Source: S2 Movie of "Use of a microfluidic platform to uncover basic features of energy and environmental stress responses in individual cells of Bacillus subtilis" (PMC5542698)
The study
The authors grow Bacillus subtilis in a microfluidic device under constant medium flow, switch to medium containing a stressor, and follow single-cell lineages for many generations to study activation of the general stress sigma factor σB.

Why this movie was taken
It belongs to a CCCP concentration series (25, 40 and 55 μM, plus a DMSO vehicle control). CCCP depletes ATP and is used as an energy stressor. The strain, MTC1801, is called wild type; it is immotile (hag A233V) and lacks the blue-light sensor YtvA. Only the GFP channel is shown, in greyscale: PrsbV-mNeonGreen, a reporter of σB activity. Cells grow in narrow vertical side channels, with mother cells toward the bottom and the feeding/waste channel toward the top. Frames are 10 min apart; the clock (hours:minutes) runs from 00:00 to 26:30. The label "25 uM CCCP" appears when CCCP is introduced. No scale bar.

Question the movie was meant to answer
Does reporter signal in these cells change after 25 μM CCCP is introduced, and if so when, how much and for how long?

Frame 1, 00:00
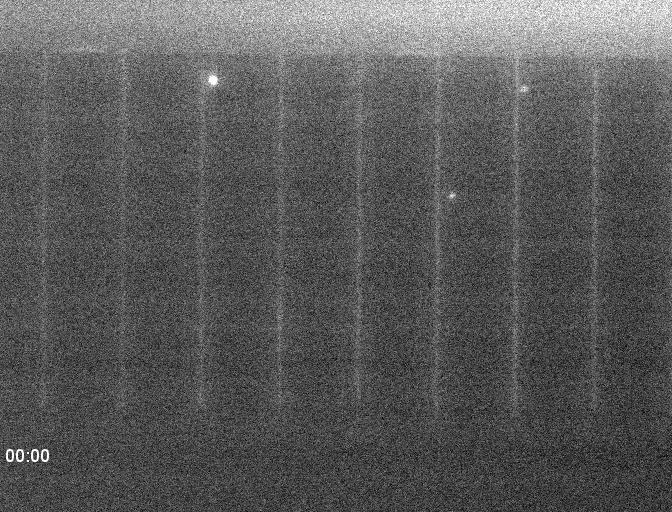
Each side channel holds a lineage of *B. subtilis* fed by medium from the main channel. As the cells grow and divide, the mother stays at the closed end and her descendants are pushed toward the flow. From other work, unstressed cells keep σB inactive because the anti-sigma factor RsbW binds it, while RsbW also uses ATP to phosphorylate the antagonist RsbV. Under energy stress, the phosphatase RsbP, with its partner RsbQ, dephosphorylates RsbV, which then captures RsbW and frees σB. Falling ATP may also weaken RsbW's kinase activity. Free σB transcribes its own operon from PrsbV, so the mNeonGreen reporter reads out a promoter inside a positive feedback loop. CCCP will test this branch by collapsing the proton gradient that drives ATP synthesis. Without YtvA, the imaging light should not trigger σB through that blue-light sensor.

No CCCP has been introduced yet, and σB appears to be at or near its basal state. All eight lineages give only a faint, fairly even signal barely above background, with no cell standing out. That glow could be leaky PrsbV expression, autofluorescence or medium in the channels. The few bright spots lie beside the channels, so they are probably not σB-active cells in the lineages.

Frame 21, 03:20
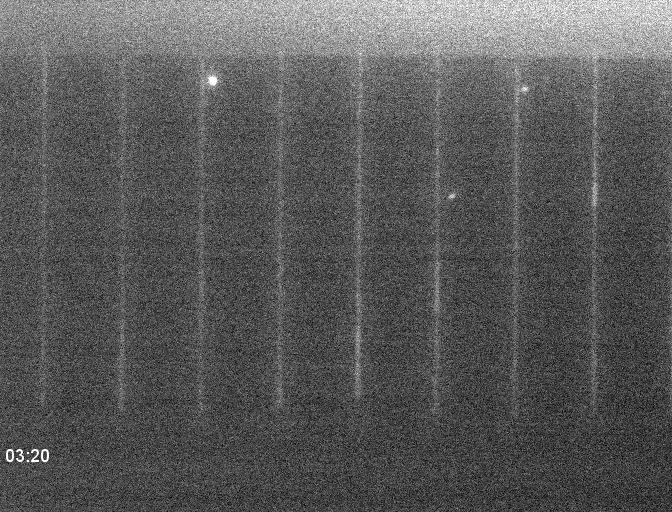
The lineages remain unstressed, with no CCCP label yet, and most cells still show only basal PrsbV–mNeonGreen signal; the average over all eight is nearly flat through 03:10. By 03:20, however, short stretches of three lineages are brighter than their neighbours: one near the closed end, the others farther along their channels. If real, they probably reflect brief, uncoordinated σB activity, with chance shifts in the RsbW–RsbV balance freeing a little σB and the rsbV operon's feedback amplifying it. In other work, such pulses occur in unstressed cells and need RsbP and RsbQ (PMC7522486). Small differences in inherited reporter could look similar. Any CCCP response must exceed this patchy baseline.

The innermost cell of the sixth lineage behaves differently. It brightens in place from about 01:00 to 01:30, reaching roughly twice its neighbours' signal, then drops to near background by 01:40, and cells of ordinary brightness refill the position by 02:00. Growth cannot dilute reporter that fast and no bright segment appears farther out, so this cell probably lysed or leaked, without any CCCP.

Curved strands in the feeding channel at 02:10 and 02:50 are probably chains of expelled descendants, consistent with ongoing growth. The bright spots beside the channels have stayed fixed, supporting the view that they are not lineage cells.

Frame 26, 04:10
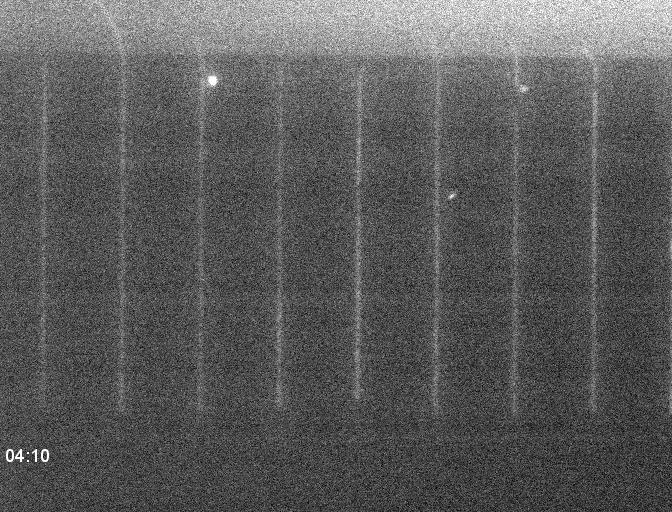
Before any CCCP arrives, growth carries the brightest cells out of their lineages, while all the lineages together become a little brighter. In the eighth lineage, the bright stretch moves toward the mouth by 03:30 and is gone by 03:40. In the sixth, it moves outward through 03:50, reaches the mouth by 04:00 and is gone by 04:10. Its distance from the closed end grows about 1.6-fold in 20 minutes, and such movements across all the lineages give a doubling time near 28 minutes, slightly longer than the 25 minutes or so of the first three hours. Each cell is pushed by all the growth beneath it. Strands bending into the feeding channel fit this outflow.

This coherent movement makes focus flicker unlikely for the bright stretches and supports real cell-to-cell differences in reporter, probably from brief σB pulses. The fifth lineage's weaker signal spreads outward, as expected if growth dilutes stable mNeonGreen among descendants.

From 03:20 the average PrsbV–mNeonGreen signal also rises, by about a quarter of its early level by 04:10. The cells look slightly sharper too, but the signal summed across their width rises as well, so focus is not the whole cause. Slower growth would dilute the reporter less, and some extra σB activity is possible.

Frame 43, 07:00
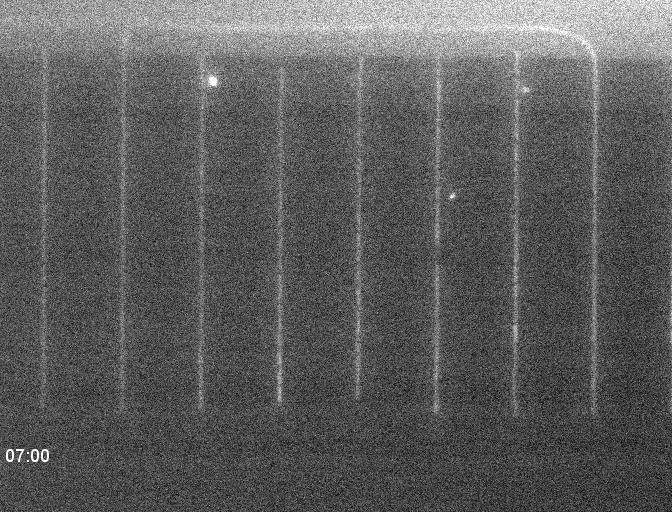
No CCCP label has appeared by 07:00, yet all eight lineages have become steadily brighter, so this is no longer only patchy noise. Summed across the cell width, PrsbV–mNeonGreen stands about 1.6–1.7 times above its level in the first three hours. Growth has slowed over the same period: brighter stretches move outward at a pace that lengthens the doubling time to about 35 minutes. Slower growth dilutes stable mNeonGreen less, which would account for most of the rise at little change in synthesis; a small shared increase in σB activity may add to it. A gradual fall in fresh medium, perhaps as chains obstruct the flow, is a possible cause, but nothing here reports nutrients.

Brighter stretches still occur at different times on top of this rise, near the mouth of the second around 05:10 and low in the seventh at 07:00, fitting independent small σB pulses.

The fourth lineage loses the signal of its innermost cell between 05:50 and 06:00. The gap stays dark for nearly an hour, then is filled again by 07:00. That cell probably lysed, and its relatives later took its place.

The eighth lineage sends out a long chain of descendants, emerging by 05:40 and trailing past several neighbouring mouths from 06:00. Its cells have probably divided without separating. In other work, *B. subtilis* forms such chains when low σD activity limits septum-cleaving autolysins.

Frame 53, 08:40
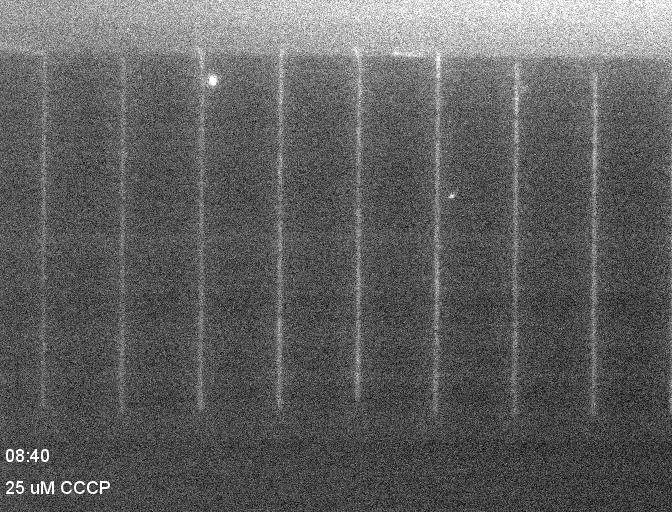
CCCP is labelled by 07:20, but the cells show no step in σB output by 08:40. PrsbV–mNeonGreen stays at the raised level reached before the label, about 1.65 times that of the first three hours, and is flat in all eight lineages. The sixth lineage is slightly brighter at its mouth, within the range seen before CCCP. mNeonGreen matures quickly in other work, so maturation alone is unlikely to hide a strong response over 80 minutes. Either CCCP has not yet reached the cells at an effective dose, or 25 μM leaves enough ATP for RsbW to keep RsbV phosphorylated.

Growth continues after the label without a further change. The seventh lineage's bright segment and other stretches move outward at a rate that implies biomass doubling in about 36 minutes, as slow as just before the label but slower than the 25 minutes of the first three hours. This slowing therefore began before CCCP and cannot be blamed on it.

The sixth lineage loses its innermost signal between 07:00 and 07:10, and its relatives fill the gap by 07:50, as expected if that cell lysed. The eighth lineage's long chain swings out into the feeding channel from 07:20 to 07:50, probably because flow changed, and no longer protrudes by 08:20.

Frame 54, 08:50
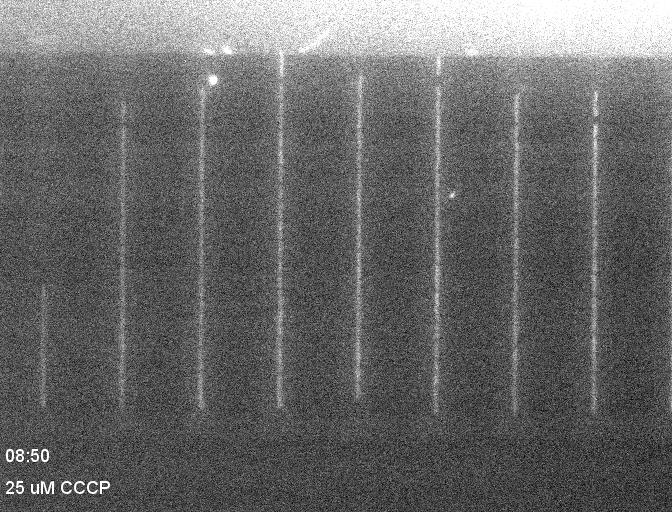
The cells brighten together and almost stop growing, while several lineages lose cells from their open ends. Within 10 minutes, PrsbV–mNeonGreen in the cells that remain rises from about 1.6 to 2.1 times its early level, in all eight lineages and down to their closed ends, beyond the earlier patchiness. Features inside the columns hardly move outward. This is what an effective dose of CCCP would do: energy falls, growth stalls and σB is freed. The stall itself also matters, because reporter that is still being made is no longer diluted, so σB activation need not supply the whole step.

The first lineage shrinks to roughly its inner third, the second, third, fifth, seventh and eighth shorten less, and gaps separate short outer segments in the fourth, sixth and eighth. A flow disturbance probably pulled out outer cells, with linked chains dragging many at once; cells and a strand now lie just outside the channels. The glow in the feeding channel also rises sharply, consistent with a change in flow or medium, so CCCP may be reaching the cells only now. Lysis could also erase cytoplasmic reporter, but loss from the mouth inward favours removal.

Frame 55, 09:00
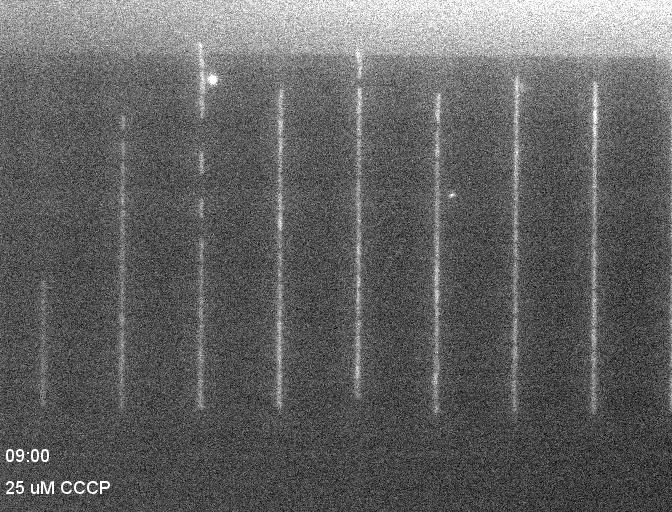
The shared rise continues and growth is almost halted, the clearest sign so far that the cells' energy supply has fallen. PrsbV–mNeonGreen reaches about 2.4 times its early level, in every lineage. The first lineage lengthens by only about 5%, where a 36-minute doubling would add about 20%. Further losses at its open end are not the reason, because a bright stretch well inside the fourth also moves outward by only about 2%. With growth stalled, ongoing synthesis accumulates undiluted, and that could supply half or more of the rise since 08:40; freed σB probably supplies the rest.

Outer cells are still detaching. In the third lineage, the column breaks into short pieces with wide gaps, and its outermost piece now reaches past the mouth. Growth from below would push touching cells together, so flow is probably drawing loosened cells or short chains outward. Lysis of the cells between the pieces remains possible. The fourth and sixth lineages have lost their detached outer segments, and the strand and cells outside the mouths have been washed away.

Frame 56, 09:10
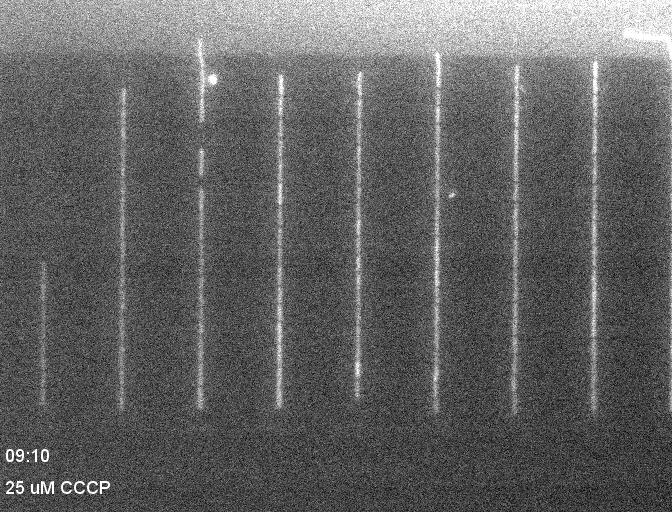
All eight lineages reach their brightest signal yet, about three times the early level, just as growth begins to recover. PrsbV–mNeonGreen gains as much in these 10 minutes as in the previous 20, although the cells are dividing their reporter among more biomass again. Undiluted accumulation cannot explain that, so the promoter must be working harder, at roughly three times its rate before 08:40. This is a shared σB response, presumably through RsbP–RsbQ freeing RsbV, though the movie does not show the phosphatase. It is uneven along each column: the inner cells of the fourth and fifth and the outer cells of the eighth stand out.

The first column lengthens by about 12% and the bright stretch in the fourth moves outward by about 14%, equivalent to doubling in roughly 50–60 minutes, faster than at 09:00 but still slow. In the third lineage, the inner column advances and closes a gap while the outer pieces barely move, as expected if growing cells push only those they touch. The fifth lineage still loses its detached outer piece.

A bright strand bends into the feeding channel from a lineage at the field's edge, probably expelled chained cells. The medium's glow has fallen since 08:50 while the cells brightened, so stray light is not the cause.

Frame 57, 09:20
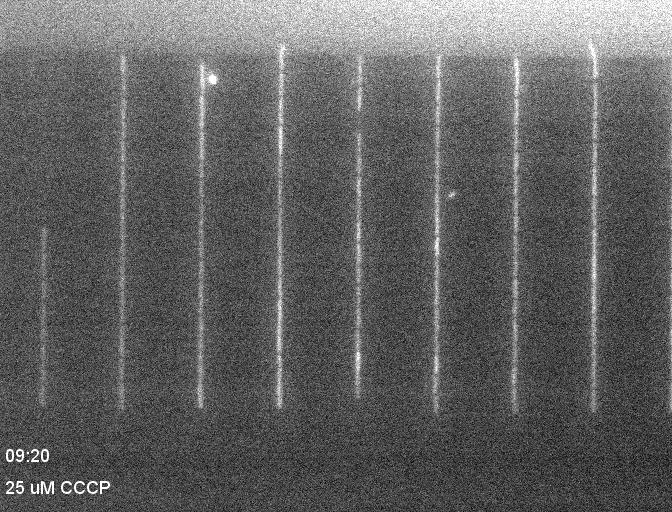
The lineages resume fast growth in 25 μM CCCP, and their shared σB response stops rising. The first column lengthens by about 25% in 10 minutes, and the brighter stretch in the fourth moves away from the closed end by a similar fraction, implying a doubling time near 31 minutes, faster than just before 08:40. PrsbV–mNeonGreen is still about 2.9 times its early level in all eight lineages, only slightly below 09:10, so synthesis must still be above its earlier rate to offset the faster dilution. Recovery of growth while CCCP is labelled suggests the cells have restored enough ATP, perhaps by relying more on glycolysis, or that the effective dose has fallen. Renewed RsbW kinase activity would then rephosphorylate RsbV and recapture σB.

In the third lineage, growing cells close the gaps and restore a continuous column, while its outermost cells are lost. The second refills to its mouth, and cells of the fourth and eighth now protrude into the feeding channel. The fifth opens a new gap behind its outer cells, so detachment continues.

Brighter stretches in the fourth, fifth and sixth lineages stand out above the shared signal, so related cells responded with different strength.

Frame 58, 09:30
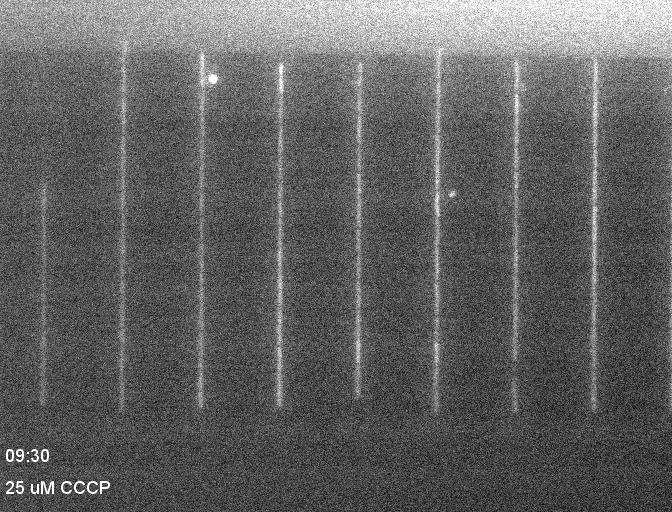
The lineages are growing fast and their shared σB response is now fading. PrsbV–mNeonGreen falls from about 2.9 to 2.4 times its early level in 10 minutes, in all the lineages except the short, still refilling first. The fall is somewhat slower than growth alone would dilute stable mNeonGreen, so the promoter remains active but no longer keeps pace.

The first column lengthens by about 25%. Brighter stretches midway along the sixth and well out in the fourth move away from their closed ends by the same fraction, and the eighth's by roughly as much. The agreement gives a doubling time near 30 minutes.

The fifth lineage's gap disappears. Growth of its inner column alone could nearly fill the channel, so most of the detached outer piece was probably lost. The fourth and eighth have shed their protruding cells, while the second's descendants now extend into the feeding channel. The bright cells at the fourth's mouth are an older stretch carried outward, not new activation. Rapid growth together with a fading reporter suggests that energy has recovered enough for RsbW to restrain σB again.

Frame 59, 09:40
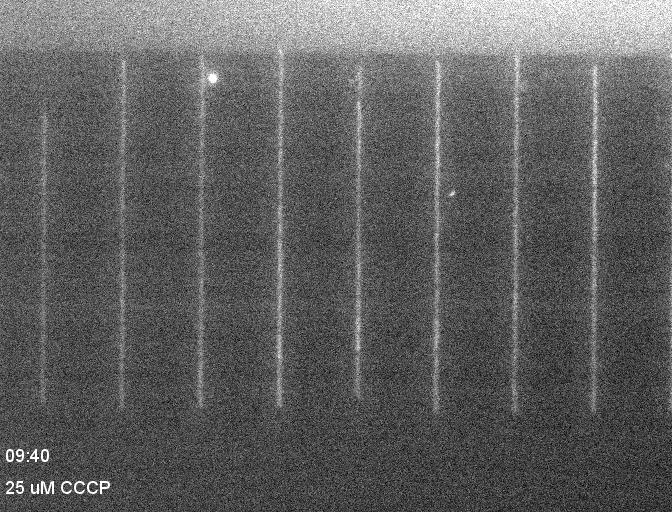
The cells grow as fast as at the start of the movie, and the shared σB signal drains away through dilution. PrsbV–mNeonGreen is about 2.1 times its early level at 09:40, down from three times at 09:10, and it falls in nearly every lineage. The first column lengthens by about 30% in 10 minutes without reaching its mouth. Brighter stretches near the closed ends of the fifth and sixth lineages move outward by roughly the same fraction, which implies a doubling time near 26 minutes. Because the innermost cells take part, growth has recovered in the mother's part of the lineage and not only near the medium.

The fourth lineage has lost the bright cells at its mouth, replaced by dimmer descendants that now protrude, while the second and sixth have shed their protruding cells. The fifth has a dim outer stretch behind its mouth, from weak reporter or loosely packed cells.

The brighter inner stretches are inherited signal being carried outward, left by cells that responded more strongly around 09:00–09:20. New synthesis is probably close to its rate before 08:40.

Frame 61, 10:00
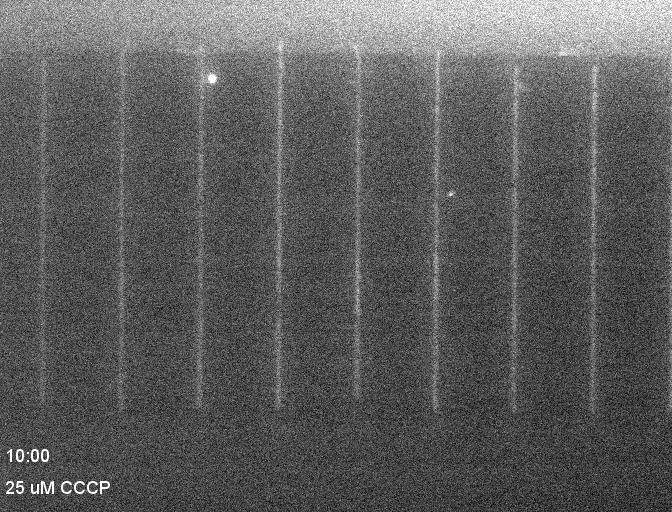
The cells keep growing quickly about 2 h 40 min after the label, and growth clears the reporter left by the shared response. PrsbV–mNeonGreen falls from about 2.1 times its early level at 09:40 to 1.5 times at 10:00, below where it stood before 08:40. With a doubling time near 26 minutes, dilution with only a low rate of new synthesis explains a fall at this speed. The first lineage finally refills its channel by 09:50, spilling chained cells past the mouth, then loses them by 10:00. The fifth lineage's brighter stretch ends up about 1.7 times as far from the closed end after 20 minutes, in agreement with that doubling time, and the sixth's bright stretch also moves outward.

The eighth lineage pushes its bright outer cells into the feeding channel at 09:50 and has shed most of them by 10:00, leaving dimmer descendants. A strand lying just outside its mouth may be some of those cells. No renewed activation follows, so RsbW probably has enough ATP again to keep RsbV phosphorylated.

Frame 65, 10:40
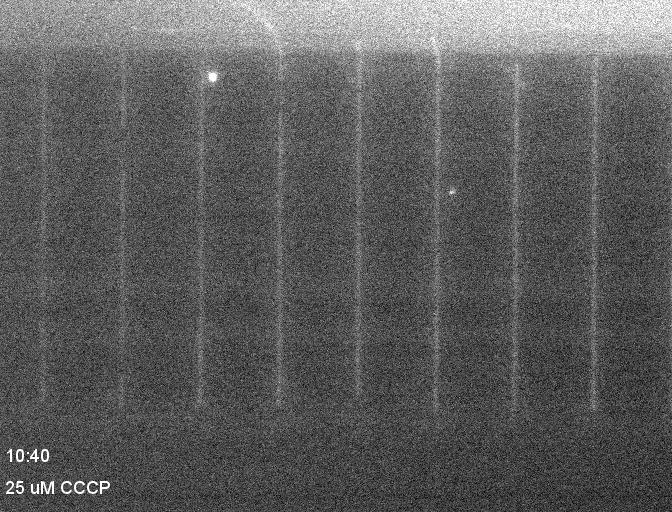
The shared σB response is over about 3 h 20 min after the CCCP label. PrsbV–mNeonGreen is only about 10–15% above its level in the first three hours, so even the higher signal present before the label has been cleared. The fifth lineage's bright inner stretch is no longer distinct by 10:40, and every lineage has faded. Cells double about every 25 minutes, which would cut stable mNeonGreen to roughly a third in 40 minutes if synthesis stopped, while carrying the brighter cells close to or past the mouth. Growth is now faster than just before the label, and this alone keeps the steady reporter level lower.

Chained descendants bend into the feeding channel from the fifth lineage at 10:10, then from the fourth at 10:20 and 10:40, showing that outflow continues. The second lineage's outer cells end abruptly above a dimmer stretch at 10:40, either a gap or weaker reporter.

The cells have therefore returned to near-basal PrsbV activity with CCCP still labelled in the medium. They may have compensated for the energy deficit, or the core circuit may have shut itself off after one pulse, as models and other experiments on σB describe (PMC10431680).

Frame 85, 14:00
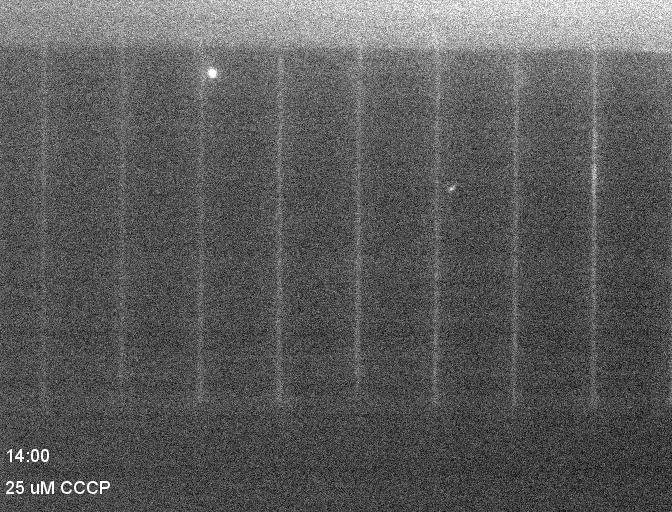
The population mounts no second shared σB response by 6 h 40 min after the label, but the eighth lineage produces two separate bursts of PrsbV–mNeonGreen. Its cells near the mouth are brighter at 12:50, and that stretch is gone by 13:30, as expected from outflow. By 14:00 a stronger stretch stands about two-thirds of the way from the closed end to the mouth. At the earlier growth rate, its ancestors would have been near the closed end at 12:50 and well inside the channel at 13:30, where the column looks slightly brighter. The 12:50 cells should already have left, so this is probably a new σB pulse inherited by close relatives.

The neighbouring lineages in the same medium stay near baseline, unlike the rise they shared around 09:00, which argues against a common trigger. A chance shift in RsbW–RsbV balance, amplified by rsb operon feedback, is more likely. Similar patches preceded CCCP, so one stronger pulse cannot establish that CCCP raises pulse size or frequency.

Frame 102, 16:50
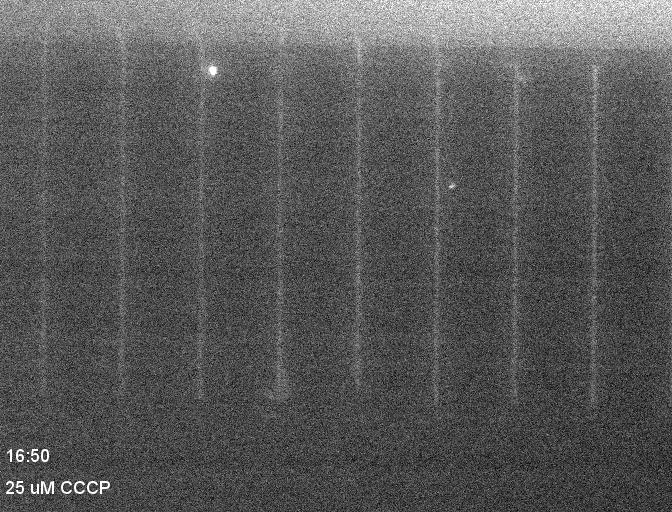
The eighth lineage has cleared its burst and returned to near-baseline σB output, and no shared response follows 9.5 hours into CCCP. Its bright stretch is largely gone by 14:30, as expected when growth pushes those relatives out, and the cells that replace them are dim. The pulse therefore did not leave a lasting σB-active lineage. Strands of descendants leaving the second and seventh lineages, and later the fourth, show that outflow continues. If doubling has stayed near 27 minutes, six doublings have diluted any reporter from 14:00 more than 50-fold, so the weak remaining signal is probably low ongoing PrsbV expression plus autofluorescence. Slightly brighter cells near the mouths of the fifth and eighth fall within earlier patchiness.

At the fourth lineage's closed end, the cell column widens from 15:50 and spreads sideways by 16:50. The innermost cells are probably buckling or squeezing beyond the channel; swelling or leakage from a damaged cell is possible. The broad patch stays dim, arguing against strong σB activation.

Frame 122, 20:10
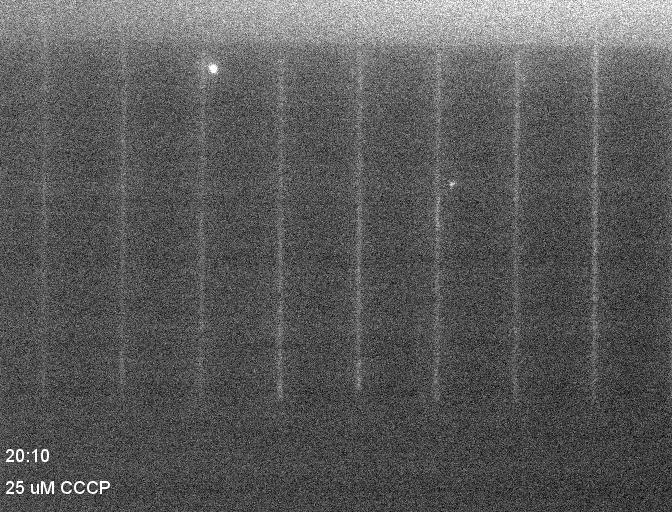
The fourth lineage clears its abnormal widening and returns to a narrow column, while σB stays near baseline across the lineages almost 13 hours into CCCP. Its wide stretch lengthens outward from the closed end through 18:30. From about 17:40 to 18:50 its signal also spills intermittently past the position where the lineage used to end, so cells are probably being pressed into extra space beyond the channel. At 19:00 narrow cells lie beneath a lumpy wide segment, the lumps move outward to 19:20, and by 19:30–19:40 the column is narrow throughout. This makes the leakage suggested at 16:50 less likely, because leaked cytoplasm would not grow along the channel. Buckled chains packed side by side fit best, though swollen cells remain possible. Overlapping cells could also account for the modest extra brightness without more PrsbV activity per cell.

At the earlier doubling time, growth alone would leave part of the lump inside the channel after 19:20. The cells probably slid back into single file or left together as a linked chain.

At 20:10 the sixth lineage has a short brighter stretch midway along, carried outward since about 19:50, and the fifth is slightly brighter at its closed end. These are candidate local pulses within the earlier patchiness.

